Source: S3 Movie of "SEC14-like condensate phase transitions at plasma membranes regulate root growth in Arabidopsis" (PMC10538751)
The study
The authors work on SFH8, a SEC14-like lipid-transfer protein of Arabidopsis thaliana, and its relation to a complex of the protease separase (ESP) and kinesin-7 proteins such as KIN7.3. They use live imaging, genetics and purified proteins to study how SFH8 is organised at the plasma membrane in the root.

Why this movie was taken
It belongs to a set of live total internal reflection fluorescence (TIRF) movies, which show only a thin layer at the cell surface. The TIRF series films the outermost tissue of the distal root meristem, 3 to 5 days after germination, in seedlings expressing SFH8-mNeon, in some lines together with KIN7.3-RFP. The frames show magenta-to-orange signal and a green background; the caption does not give the line, the markers or the colour code, so it is unsure which channel is which and whether KIN7.3 is shown. One panel, 500 frames. The methods give 100 ms intervals for time-lapse TIRF movies in general; the interval and scale of this file are not stated.

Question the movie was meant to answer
How do the fluorescent structures at the plasma membrane behave over time, in position and in persistence?

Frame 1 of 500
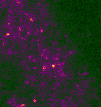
The plasma membrane at the root surface carries its labelled protein unevenly, as scattered diffraction-scale clusters within a weaker, grainy pool. The outermost cells of the distal meristem press against the coverslip, and TIRF excites only a layer of roughly 100–200 nm, so the signal comes mainly from the membrane and the cytoplasm just beneath it. The label is probably SFH8-mNeon, though KIN7.3-RFP cannot be excluded; the smooth gradation from dim to bright suggests a single intensity scale rather than two proteins.

SEC14-like proteins generally exchange lipids and help shape phosphoinositide pools, whereas kinesin-7 proteins bind microtubules; the separase–kinesin complex could therefore connect SFH8's membrane organisation to the cytoskeleton and to proteolysis.

At this moment a few clusters are far brighter than the rest, presumably holding more molecules or lying closer to the coverslip. Most are compact, but some are elongated or aligned in short rows, which could be neighbouring clusters or short filaments. One flank is almost empty, probably where the curved cell surface leaves the evanescent field. The following frames will test whether clusters stay anchored, diffuse, travel along tracks, or appear and vanish through exchange, trafficking or bleaching; one frame cannot distinguish these.

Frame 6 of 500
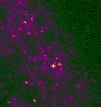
The labelled protein behaves as two populations: a few clusters hold their place in the membrane, while others last only a frame or two. The brightest cluster stays put, weakening and distorting briefly in frame 3 before recovering, and two other clusters, one near the bottom and one in the upper part, also keep their sites. The recovery argues against bleaching or disassembly; small axial movements or changing fluorophore emission could cause such flicker. The anchored clusters are probably confined by lipid domains, the cell wall or cortical scaffolds.

By contrast, a strong spot near the left margin is gone by frame 2, and another shows in frame 2 only, over the nearly empty flank. These may be vesicles or molecules passing through the evanescent field, or brief membrane binding. A site in the upper group brightens over frames 5 and 6, possibly recruitment.

No cluster clearly runs along a track, and the short rows from frame 1 do not persist, which weakens the filament reading.

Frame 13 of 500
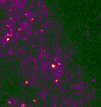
The membrane seems to hold fixed sites whose occupancy or emission fluctuates, so the earlier split into stable and short-lived clusters looks too sharp. The brightest cluster keeps both place and strength, while its close neighbour dims and then returns at the same spot. A lower-left cluster fades almost completely by frame 9 and is strong again at 13, and a site below the brightest cluster lights up at 8, 12 and 13. Repeated binding and release at anchored platforms would do this, but so would fluorophore blinking or small axial movements.

Other signals are briefer: a spot beside the brightest cluster shows only in frames 8 and 9. The upper site suspected of recruitment is dark by frame 7, so that reading is not supported.

Near the left margin, a site bright at 7 and 11 gives way to one about two spot-widths away at 12 and 13. Weak signal remaining at the first site favours two neighbouring sites, though a single hop is possible; directed transport is not evident.

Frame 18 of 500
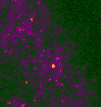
The fixed-site picture holds, and occupancy at single sites now seems to change within one or two frames (100–200 ms if the general TIRF interval applies). The left-margin cluster stays put from frame 13 to 16. At 17 it is gone and the site diagonally above it is bright, and by 18 both are nearly dark. The signal has thus returned to about where it was before frame 12, which strengthens the reading of two adjacent sites exchanging label or blinking independently, although a molecule hopping between them would look alike.

To its right, a barely visible site flares at 14, weakens at 15 and stays faintly detectable at 17. This abrupt rise could be a vesicle or a few molecules arriving, or fluorophores recovering from a dark state.

The brightest cluster, the lower-left cluster and an upper-group site keep their positions, so a general focus shift cannot explain the local losses. The site below the brightest cluster persists to 17, then weakens. No cluster shows sustained directed travel.

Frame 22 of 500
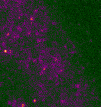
Even the membrane's brightest site can go dark within a few frames. The central cluster stays intense through frame 19, drops to about half at 20, leaves a trace at 21 and is gone at 22, without moving along the surface. This stepped decline fits several molecules unbinding, internalisation or bleaching; a dark phase is still possible, since nearby sites have recovered before. Its close right-hand neighbour, already lit in most earlier frames, holds from 19 to 21 and disappears at 22 too, so the cluster has not hopped there, and a brief local lift of this membrane patch could contribute to the last step.

A new site on the left margin goes the other way: a trace at 18, clear at 20, and very bright at 21 and 22. It lies more than three spot-widths from the earlier pair, so it is a separate place. Recruitment or vesicle arrival could produce it. The lower-left cluster is dark from 19 onward, whereas an upper-group cluster and two near the bottom persist, arguing against general defocus.

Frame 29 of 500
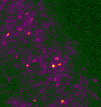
The membrane refills a local group of sites at once. The central cluster, gone at frame 22, is at full strength again at 23 and in its old position to within about a tenth of a spot-width, so its darkness lasted a frame or two and irreversible bleaching of the whole cluster is excluded. Its right-hand neighbour returns in the same frame, and a cluster further left comes on with them. Such a shared onset suggests a common cause, perhaps local membrane approach to the coverslip or coordinated binding, although the surrounding weak pool does not brighten and the shared timing could be chance.

The central cluster then holds its place through 29. The patch beside it resolves into two clusters, more likely neighbouring sites with fluctuating emission than a splitting structure, since the upper one was faintly lit at 22.

Elsewhere sites vary independently: the left-margin cluster drops to a trace at 23–24, is strong again at 25 and fades over 26–28, while one near the bottom becomes strong by 27. A spot beside the sparse flank appears at 25, is still clear at 26 and has faded by 27. Sustained travel is still not seen.

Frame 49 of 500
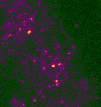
The membrane keeps its sites while their labelled occupants turn over or go dark, and the central cluster now shows how short a dark phase can be. It is lit through frame 41, undetectable at 42 alone, weak at 43 and at full strength in the same position by 44. Its two close neighbours stay lit at 42, so a local lift of the membrane is unlikely; unbinding and rebinding at an anchored platform, or blinking of a few fluorophores, fit better.

Just left of the central cluster, one site flares intensely at 34, again at 39–40 and again at 44, each time at the same place and each time gone or weak within one or two frames. A site near the sparse flank brightens at 38, peaks at 39 and is weak by 40. Repeated bursts at one position suggest a preferred docking or binding place, or a small group of molecules blinking, rather than vesicles landing at random.

The cluster near the bottom drops out from 30 to 35 and returns abruptly at 36, in place. Below the central group, a cluster strengthens to 38, is largely gone by 40, and two compact spots lie there at 49. No cluster visibly travels.

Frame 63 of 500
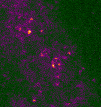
The membrane reuses the bursting site left of the central cluster. This is the place that flared at frames 34, 39–40 and 44; it is weak at 50–51, becomes one of the most intense signals in the field from 52 to 55 with its peak at 54, and has faded by 57, without leaving its position. Recurrence at one point argues against chance vesicle landing; a vesicle visiting a preferred site, a surge of binding, or strong emission by a few molecules all remain possible. The flare keeps the width of an ordinary spot throughout and no patch spreads around it, so fusion with release into the membrane is not supported.

The strongest upper cluster drops to about half at 53–54 and is back by 55, while the central cluster only fluctuates and neither loses its site. A spot in the upper-left group flashes strongly at 53. Below the central group, the stronger spot is bright at 50, almost gone at 52, lit again at 53, dark at 54 and weakly lit at 57–58 in the same place, consistent with repeated refilling or fluorophore recovery rather than departure along a track. Long-lived sites near the bottom and beside the sparse flank also keep their places.

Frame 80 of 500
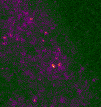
The membrane's anchored sites again outlast the emission of their occupants. The central cluster is dark at frame 64, reappears at 65, is dark from 66 to 70 and regains full strength in place by 73. Its right-hand neighbour is lit throughout 66–71, then goes dark at 72–73 just as the central cluster returns, and is back by 75. Two sites closer than a cell's width thus switch out of step, so membrane lift or defocus is unlikely; release and rebinding at retained platforms, or fluorophore blinking, fit better.

The strong upper cluster falls in steps from 66 to 70 and returns only at lower strength from 71, so this site loses much of its label or emission. The site further left of the centre, steady until about 62, stays dark through the rest of this stretch. The group below the centre is lost by 77, while two sites between the upper and central groups are lit from about 75–77 and remain at 80.

Beside the sparse flank one site flares at 64–65 and is gone at 66; over the flank another flickers at 64, 66 and 68, flares at 70–71 and is gone by 73. Both suggest brief retention rather than a passing particle. The cluster near the bottom persists throughout, and no directed travel is evident.

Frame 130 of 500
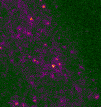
The membrane keeps a small set of durable sites while others are occupied in discrete episodes. The central cluster, one upper cluster and the one near the bottom are lit without a gap in this stretch, all in place despite varying strength; the central cluster's right-hand neighbour drops out only at frame 119.

Other sites behave like switches. Left of the centre, a cluster is lit from about 81 to 102, dark from 103 to 121, and lit again from 123 at the same spot to within a tenth of a spot-width. Beside the sparse flank, a signal rises over frames 91–92, holds a nearly constant level to 102 and is absent at 103. Such flat plateaus with sharp edges suggest that each site holds one or a few labelled molecules or complexes, which bind and leave or switch between bright and dark states; a large vesicle would more likely change gradually.

Between the upper and central groups, the two sites lit at 80 are gone by 88; one nearby is strong at 86–97 and lost by 105, another lasts to about 118. No continuous path links these, so they are probably separate sites. The diffuse pool is slightly weaker than at the start, so slow bleaching is under way, yet new clusters still appear at 130.

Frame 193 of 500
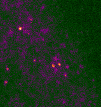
The membrane re-arms an old site while losing another for good within this stretch, which favours platforms that outlast their occupants. The central cluster is dark at frames 141–142 while its right-hand neighbour stays lit, is back at 143, and drops out again at 181, each time returning in place within two or three frames. In the upper left, a site that has carried weak signal since the start is near background at 145–152, then jumps to about twice its former level over 153–156 and becomes the brightest at 193. Recruitment of more label or renewed delivery would explain this jump; fluorophore recovery remains possible. It still flickers dark at single frames such as 176.

The cluster near the bottom vanishes abruptly at 155–156 and stays lost, whereas its lower neighbour fades by about 142. Single-step loss fits the release or bleaching of very few molecules better than gradual dispersal. The site left of the centre is dark at 163–169 and returns in place.

Beside the sparse flank, a surge at 138–150 falls on a site lit before and after, and a second begins at 186. Below the central pair, one weak site flickers on and off at the same place from 166 to 193, so transport is not required.

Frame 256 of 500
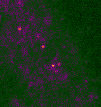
The membrane's sites reopen repeatedly, on very different timescales. The upper-left cluster stays bright for most of this stretch, but drops for only one or two frames at a time, for example at frames 199, 201, 214–215, 236 and 245, and returns in place each time. Permanent bleaching of all its molecules cannot explain these dips; rapid exchange at a retained platform or fluorophore blinking fits. The central cluster likewise goes dark at 243 alone.

Between the upper and central groups, another site switches slowly: it comes on within one frame at 222, holds a plateau to about 250, is dark at 251–254 and is on again at 255 at the same position. The site below and to the side of the central pair is lost around 203–214, relit at 225–245, and by 256 leaves only diffuse signal.

Other sites stop: an upper cluster lit since the start disappears at 242, and the site left of the centre goes dark at about 252. The two left-margin clusters seen at 193 are gone by 203. Beside the sparse flank, the site that surged earlier bursts repeatedly until 216 and then goes quiet, again suggesting preferred retention. No directed travel is evident.

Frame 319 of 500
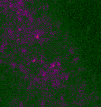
The membrane's retained sites empty and refill independently, some for tens of frames and some for one. The site between the upper and central groups holds a steady level to frame 271, is dark from 272 to 292, returns in place at 293, and is lost again at 316. Its level and position after each return are similar, as expected if the same small number of molecules or complexes is present or emitting. The central cluster, now about a quarter weaker than before 240, goes dark only at 297. The upper-left cluster dips at 297–298 too, but also at 269–270, 293, 300–301 and 318, so the overlap is probably chance; the middle site and the central cluster's right neighbour stay lit, excluding a focus shift.

Left of the centre, the site lost around 252 comes back at 289–302 and again from 314, so the spot there at 319 is an old site refilled. The bottom cluster, lost since 155, is also relit at about half strength from 259 to 273.

An intense, two-lobed flare appears below the central group at 265, peaks at 267 and fades over about ten frames; a spot returns less than half a spot-width away at 299–301. Vesicle visits or brief clustering at a preferred place are plausible. No directed travel is evident.

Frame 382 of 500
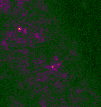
The membrane loses most of its central cluster in one step while other sites keep switching. The cluster, bright at frame 348, falls abruptly at 349 and does not regain its strength; weaker, intermittent signal soon returns about a quarter of a spot-width away and is strongest near 380–382. Loss within one frame fits release or bleaching of the last few molecules at the original place, leaving dimmer neighbours, rather than a structure drifting away. Its right-hand neighbour stays lit apart from single-frame dips at 348 and 353, so the membrane has not lifted.

The upper-left cluster keeps flickering for one to three frames at a time, including 329–330, 339, 352–354 and 370–371, and is the brightest in the field at 382. A newer upper-group cluster has a long dark phase from 341 to 358, then returns. This independence fits exchange at each platform, or fluorophore blinking.

The site between the upper and central groups, lost at 316, is back in exactly the same place from 356 to 372, at its earlier level, and gone again at 373. The site left of the centre is dark at 334–336 and 354–358 and lost by 379. Over the sparse flank, one spot flashes at 356 and repeatedly at 361–368 in place, again suggesting retention. Directed travel remains unseen.

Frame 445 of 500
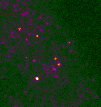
The membrane loads one retained site in discrete steps. Below and left of the central group, a site flickers weakly at frames 385–396 and is dark at 397–401; it is lit from about 402 and holds a roughly constant level from 404 to 435, then nearly doubles over 436–438 and is the brightest in the field at 445, without moving. Two levels with a sharp change between them suggest that a second molecule or complex of similar size has joined the first, or has started to emit; a vesicle settling slowly toward the coverslip would give a smoother rise.

In the central group, the upper neighbour is dark at 391–398, switches on at 399 and then stays lit with its right-hand partner, both in place. The remnant of the former central cluster only flickers weakly, about a quarter of a spot-width from the old position. The site left of the centre returns at about 405 at its old place, and the site between the upper and central groups is relit at 422–437 at about half its former level.

The upper-left cluster drops out at 433–435 and in single frames at 438 and 440, and is strong by 442, again ruling against permanent bleaching. A flare over the sparse flank at 386–394 falls on the site that flashed at 356–368. Directed travel remains unseen.

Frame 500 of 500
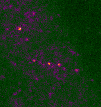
The membrane empties its newly loaded site in steps, and reversibly. The cluster below and left of the central group falls to its half level at frames 446–449, is back at full level at 450–455, returns to half from 456, rises once more at 471–472 and stays weak from 475 to the end, all without displacement. Switching between similar levels fits one or two molecules or complexes leaving and returning, or blinking, better than slow withdrawal or steady dissociation.

Of the two close central neighbours, the upper goes dark at 464 and stays lost, while the lower keeps its site to the end. Half a spot-width from the lower one, an intense flare bursts at 470–472, among the brightest of the movie, and is gone at 473 with the neighbour unchanged; it recurs more weakly at 488 and strongly at 497–498. A vesicle at a preferred site or a brief burst of binding could do this. The upper-left cluster is dark at 472–476 and 482–483 but strong between and at 500. A flare beside the sparse flank lasts only frame 463, on the site lit at 445, and new spots appear left of the centre and beside the flank at 497–500.

The movie thus shows positions that persist and occupancy that does not. Anchored platforms exchanging label probably explain this, but blinking is not excluded, and no sustained travel is seen.

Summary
The plasma membrane of the outermost root cells holds a labelled protein, probably SFH8-mNeon, as a weak diffuse pool with diffraction-scale clusters at fixed sites. Signal at these sites switches on and off, often within one frame and between flat levels, as if each site held one or a few molecules or complexes that bind and leave, or blink. If the general 100 ms interval applies, the movie lasts about 50 s. The central cluster is lit from frame 1 to 348 with dark gaps of one to five frames (22, 42, 64, 66–70, 141–142, 181, 243, 297), weakens by about a quarter near 245–250, and loses most of its signal in one step at 349. Its right-hand neighbour is lit at one position in nearly every frame from 1 to 500. The upper-left site is weak until 152, jumps up at 153–156, then flickers for a few frames at a time and is the brightest cluster at 500. The bottom cluster is lit to 154, except at 30–35, and again weakly at 259–273. The diffuse pool falls by roughly a sixth, so some bleaching is likely.

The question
The movie answers partly. Position is clear: clusters stay where they form. Of about 180 signals followed for six frames or more, the median net shift is a tenth of a spot-width and none moves by a full one, whereas in the companion recordings of diffusive clusters (S1, S2) spots travel several spot-widths. Sites also return to the same place after long gaps, such as the one between the upper and central groups (lit at 222–250, 255–271, 293–315 and 356–372). Persistence is mixed: some signals last one to three frames (the flank at 2 and 463, the flare at 470–472), some hold a plateau for ten to thirty frames, and some last over a hundred. The movie cannot tell whether dark phases mean dissociation or blinking; mNeonGreen switches between bright and dark states under blue light alone [PMC6031688]. Without a stated marker, line, interval or control, it cannot assign this behaviour to SFH8, KIN7.3 or separase.

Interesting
1. Neighbouring sites fluctuate independently: the central cluster is dark at 66–70 while its right-hand neighbour stays lit, and the neighbour goes dark at 72–73 as the cluster returns. Frame-to-frame fluctuations of the main sites over the first 150 frames are essentially uncorrelated, so focus is not the cause. Fairly sure of the independence, unsure whether binding or blinking drives it. Single-molecule tracking and FRAP, compared with fixed cells to measure blinking, would test this.

2. One site below and left of the centre fills and empties in steps: about one level at 404–435, twice that at 438–445, half at 446–449, full at 450–455, then down again. This suggests units of similar size joining one platform. Moderately sure of the steps, unsure of the unit. Step counting on raw intensities with a single-mNeon standard would test it.

3. Some places burst repeatedly: the site left of the central cluster flares at 34, 39–40, 44 and 52–55, and one beside the sparse flank at 138–150 and 186–216. They may be preferred docking or binding places. In other Arabidopsis cells the cell wall constrains membrane proteins and sets nanodomain size [PMC6601011], so wall contact could anchor them. Low to moderate confidence. A vesicle marker, wall or microtubule perturbation and longer low-dose imaging would test this.

